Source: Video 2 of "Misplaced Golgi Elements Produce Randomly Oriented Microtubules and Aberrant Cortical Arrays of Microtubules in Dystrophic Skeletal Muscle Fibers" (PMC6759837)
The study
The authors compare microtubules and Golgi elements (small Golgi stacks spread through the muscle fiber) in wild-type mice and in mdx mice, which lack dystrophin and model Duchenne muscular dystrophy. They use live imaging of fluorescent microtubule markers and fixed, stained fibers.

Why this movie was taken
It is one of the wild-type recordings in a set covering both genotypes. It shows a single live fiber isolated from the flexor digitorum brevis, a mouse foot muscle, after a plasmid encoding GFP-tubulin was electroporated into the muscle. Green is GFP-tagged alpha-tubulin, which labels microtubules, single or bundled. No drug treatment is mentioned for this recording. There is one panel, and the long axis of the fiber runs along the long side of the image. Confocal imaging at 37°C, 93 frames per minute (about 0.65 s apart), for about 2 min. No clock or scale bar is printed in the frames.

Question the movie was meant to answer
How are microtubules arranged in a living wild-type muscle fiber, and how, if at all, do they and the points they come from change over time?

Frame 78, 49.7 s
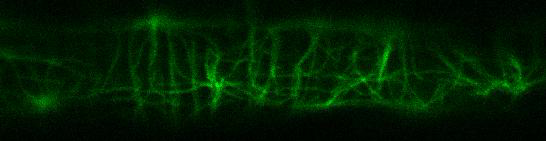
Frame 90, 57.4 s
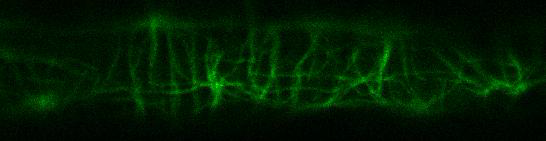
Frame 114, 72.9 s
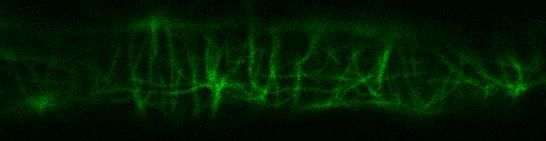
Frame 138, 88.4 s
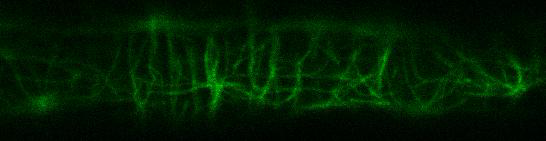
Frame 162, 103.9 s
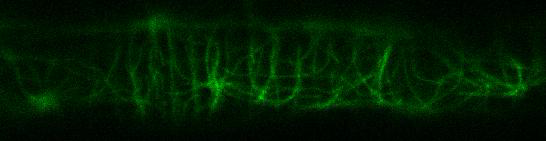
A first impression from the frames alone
The star's two prongs bow apart and reconverge into a closed, eye-shaped loop. Frames: the second prong appears from about 40 s. By about 61 s, and most clearly at 85-89 s and 99-104 s, the two prongs bow around a dark gap and approach each other again at their far ends, so they look like a loop rather than free rays. The gap keeps roughly its place and shape for tens of seconds. The notes describe two prongs but not the closure. Inference: the microtubules may be wrapping an excluded object such as an organelle, the second may be zippering onto the first at its far end, or a guide such as a sarcomere-linked membrane structure may flank both. Two prongs at different depths could overlap in projection and give the same shape.

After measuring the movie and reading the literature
Microtubules refill an eye-shaped outline already there
In one living mouse muscle fiber, microtubule tracks leaving one star-shaped organizing point outline a small eye shape that was already there when filming began; its left side shrank back and then regrew along nearly the same curve, so the eye was not first made by two rays bending apart and meeting.

This report concerns one star in one wild-type fiber. Depth, contact and the cause of the shape cannot be tested in this movie, and no chance control was run for path reuse.

The star does carry an eye-shaped pair of tracks on its upper side. In averaged frames two curved lines lie about 1 µm apart, about 3 µm long, with a gap 29-42% darker than the sides in the last 34 frames. Drift is under a pixel and no frames repeat.

The story told about it does not hold. The eye is already there in the first 25 frames, blurrier and with a third line down its middle, and the still printed as Fig. 2B shows it. The left side then disappears, far end first, around frames 33-40, and returns outward from the star around frames 63-82 at 6.7 µm/min, within about a pixel of its former curve. A stub near the star stays. The right side only dims by about half, then refills. The middle line comes and goes, and the eye is cleanly dark only for about the last 26 seconds.

Some measurements go against a simple account. For part of the movie an extra right ridge leans out to x 221-222, so some spreading on that side occurred. Both growth fits, 6.7 and 4.4 µm/min, lie below the paper's wild-type mean of 7.8, and the loss, about 24, lies above its 14.5. They rest on hand-chosen points; unselected fits differed.

Still, loss toward the star and regrowth away from it are what growing and shrinking microtubules do. The authors drew their wild-type kymograph through this structure and described repeated growth from a common origin. They did not describe the eye.

Whether the far ends touch cannot be told: the sides merge into one peak, and a spot sits there even while the left side is absent. A wrapped organelle is disfavoured by the strand in the gap, though a strand passing over an object is possible.

Wild-type Video 1 has 7 of 59 candidate sites that persist as narrow lenses; three were inspected. None was tested for regrowth. The two mdx movies gave none, with an uncalibrated detector.

What is left as new is small: one stretch of one track was lost and refilled along the same curve, once. Guidance by dystrophin or another fixed structure would fit but is inference. Repeated growth along lasting tracks is the paper's own point and has a parallel in heart cells.

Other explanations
1. Overlap of filaments at different depths gives the closed look (about 60% as a contributor to the apex; compatible with the best reading). For: apex spot present without the left side. Untestable without z.
2. An excluded organelle shapes the gap (about 10%). For: similar outline early and late, about 1 µm wide. Against: a middle strand lies in the projected gap in frames 1-50 and 96-145; it could pass above or below an object.
3. Far-end zippering (about 10%). For: single peak at y 38-42. Against: the left tip advances along the curve with no lateral sweep. Contact was not tested.
4. The prongs bow apart and reconverge (about 10%; raised from my first draft). For: right ridge at x 221-222 in frames 66-90, later only 217. Against: the left edge stays within about 1 px once present, the 217 ridge is present at the same time as the 222 one at y 50, and the eye pre-exists.
5. Focus change makes the early outline vanish (about 10%). For: frames 1-20 are brighter and blurrier, and a crossing line near y 55 fades too. Against: ordered far-to-near loss and near-to-far return while sharpness is steady.

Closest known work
Nearest opened: PMC6759837 (source). Same movie, same star; already plots and states repeated growth along this line from a static organizing center. Left as new: only the description that the prong is two or three separate curved tracks making an eye, one of which is lost and refilled.
PMC9633452 (passages opened): cardiomyocytes, repeated growth and shrink runs along one track, with pause and rescue at Z-disks helped by desmin. Differs: cardiac, EB3, mostly longitudinal.
PMC10171867 (passages opened): FDB microtubules, nucleation sites, EB3 comets; no loop in passages read.
PMC11513531 (passages opened): fixed myofiber lattice and MAP4; no live loop.
PMC4423121 (not opened, abstract opening only): oMAP4 in differentiating muscle cells.
Oddoux et al. 2013, J Cell Biol (not opened; id tried was not available): known only through the source paper's summary: static Golgi elements nucleate microtubules that grow along stable ones in a permanent grid.

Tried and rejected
Outward bowing in kymographs at eight heights: not seen on the left; on the right an outward-leaning ridge at x 221-222 was found for a time. Automatic change-point fits over whole paths gave 29, 16.6 and 4.1 µm/min because near the star they lock onto a later brightness step; refits used front points chosen by eye. Fixed-path ridge tracing mostly missed the faint early left side, which free ridge detection found. The hole finder misses the filled early eye and the window starting at frame 91. Searches for loops or doublets gave nothing closer. Not run: chance control for path reuse, regrowth in Video 1, EB3 movies.

